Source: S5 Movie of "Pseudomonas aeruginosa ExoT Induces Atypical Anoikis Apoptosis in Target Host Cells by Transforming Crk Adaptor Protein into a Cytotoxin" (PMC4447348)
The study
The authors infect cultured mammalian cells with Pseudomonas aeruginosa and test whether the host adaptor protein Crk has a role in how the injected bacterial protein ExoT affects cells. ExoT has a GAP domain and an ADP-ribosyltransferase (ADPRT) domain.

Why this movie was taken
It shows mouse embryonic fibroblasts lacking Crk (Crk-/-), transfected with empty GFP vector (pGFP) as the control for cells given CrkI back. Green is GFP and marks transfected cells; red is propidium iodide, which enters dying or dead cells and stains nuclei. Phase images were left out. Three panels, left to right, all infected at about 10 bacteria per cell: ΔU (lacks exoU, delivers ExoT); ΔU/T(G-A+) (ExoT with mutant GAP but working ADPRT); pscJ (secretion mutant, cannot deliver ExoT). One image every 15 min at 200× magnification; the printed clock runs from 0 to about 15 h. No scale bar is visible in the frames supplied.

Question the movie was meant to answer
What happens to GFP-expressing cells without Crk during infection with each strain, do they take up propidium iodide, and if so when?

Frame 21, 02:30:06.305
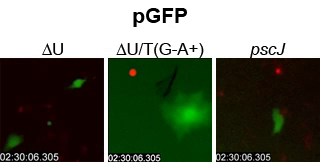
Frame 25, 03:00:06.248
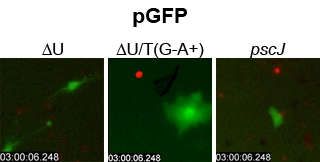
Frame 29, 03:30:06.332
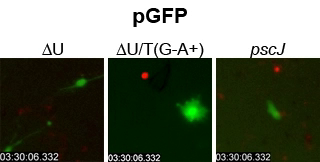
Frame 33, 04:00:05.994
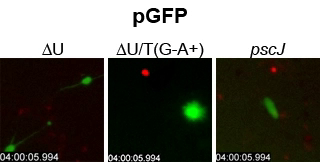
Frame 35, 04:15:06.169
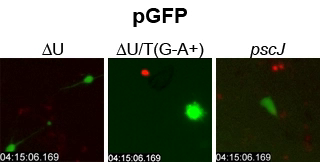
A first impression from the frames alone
Collapsed bodies travel along their tethers and slow to a stop. Seen: after collapse the upper body slides along its thread toward its original long taper, mostly between 3:00 and 5:30, and nearly stops by about 6:45. The lower body first moves away from its bulb between 2:30 and 3:00, then reverses and creeps toward it until about 9:30. Bulb and bend stay put, so this is not stage drift. Inference: both motions end up toward each cell's long process and decelerate, which resembles viscoelastic relaxation or contraction against one dominant anchor, or a microtubule-motor pull similar to nucleokinesis. Sustained body transport when ExoT's GAP is expected to suppress Rho signalling is unexplained.

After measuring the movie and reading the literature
Rounded infected cells glide, then settle
In this movie both shrunken infected mouse cells first shift one way, then slide the other way while still tethered by thin threads, and stop over the following hours without taking up the death dye; what pulls them is not shown.

First, what is against the explanation. If side-fibre release triggered the slide, fibres should go before the body turns. In the lower cell they are lost only by 4:30-4:45, after the approach has begun by 3:45; in the upper cell the thread it leaves is not lost. The cause is therefore unproven. The full pattern is also not repeated in any of the five other movies opened.

The motion itself is real in 2 of 2 ΔU bodies. After collapse at about 2 to 3 h the upper body shifts left, then travels about 22 px right and is nearly still by 6:45. The lower body first recedes, then approaches its bulb from about 46 px at 4:00 to 36 px at 9:30. The bulb varies by about 0.3 px, and landmarks move far less than the bodies, so drift is not the main cause, although raw steps of the two bodies correlate 0.54-0.61. The clock probably clips the lower body from 2:45 to 4:00, so its turning point is uncertain. Red inside both bodies stays low to 15 h compared with a dye-positive spot.

The slowing fits an exponential for the upper cell (1.1 h); the lower cell's value runs from 1.7 to 5.4 h with the window. A reversal before the slide does not suit one relaxing spring. Uneven loss of adhesion, with pull towards the surviving process, remains the leading account (45%), followed by active cell-body transport with failed tail retraction (30%). Force, myosin and microtubules are untested.

The supposed puzzle of movement while GAP suppresses Rho is weak: leukocytes with Rho or ROCK blocked leave long tails while their bodies keep moving (PMC4848558), and partial adhesion loss rounds cells and leaves retraction fibres (PMC10165398). One GAP-mutant-infected body in S5 stays put, one in S6 moves about 17 px with drift not excluded.

In S6 one of two ΔU cells moves about 11 px before dying; in S8 both bodies drift together.

The authors already report movement after rounding in HeLa (Fig 1A), print this field in Fig 5A, and show that Crk-/- cells keep adhesions and migrate normally with or without CrkI. What remains is a tethered version in two Crk-/- fibroblasts without dye uptake by 15 h. Verdict: true, small, and a new case of a known kind. Tracking many cells in the uncropped phase images is the next step.

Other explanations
(1) Active cell-body transport with failed tail retraction under low Rho: about 30%. For: long tails; such transport is published for Rho-blocked leukocytes (PMC4848558); the S5 pscJ cell covers tens of px in 4 h, so the speed is ordinary. Against: rounded bodies without visible protrusion that then stop.
(2) Passive viscoelastic relaxation of one element: about 10%. For: upper-cell exponential. Against: reversal first, window-dependent second time constant, hour scale.
(3) Microtubule-motor pull: about 10%, no marker, not testable.
(4) Drift, clipping or scaling as the whole cause: about 5%. Against: fixed bulb and landmarks. For: clipping at 2:45-4:00 and some shared steps.
GAP: S5 ΔU/T(G-A+) 1 of 1 body moves only about 5 px; S6 ΔU/T(G-A+) body moves about 17 px from 3:00 to 6:45, in a panel where one debris mark also shifts about 5 px. No GAP dependence can be claimed either way.

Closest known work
Nearest: PMC4447348 (source, opened): movement after rounding in ExoT-intoxicated HeLa. Left as new: the same kind of movement in 2 tethered Crk-/- fibroblasts, with reversal, slowing and no dye uptake by 15 h.
PMC4848558 (opened): Rho or ROCK block leaves long tails while cell bodies still move. Differs: migrating leukocytes, not rounded cells.
PMC10165398 (opened): partial adhesion loss rounds HeLa cells with retraction fibres, ROCK-dependent. Differs: minutes, no body travel in passages read.
PMC12528690 (search entry only): dying cells leave anchored membrane footprints; about the footprint, not body travel.

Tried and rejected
Red-channel phase correlation for drift: jumps to about 29 px when a dye-positive cell appears. Shared time constant: window-dependent. S8 as a repeat: bodies move together. GAP dependence: one body each way. Arm loss as trigger of reversal: wrong order in time. Bulb centroid after about 12:30: contaminated by another cell.

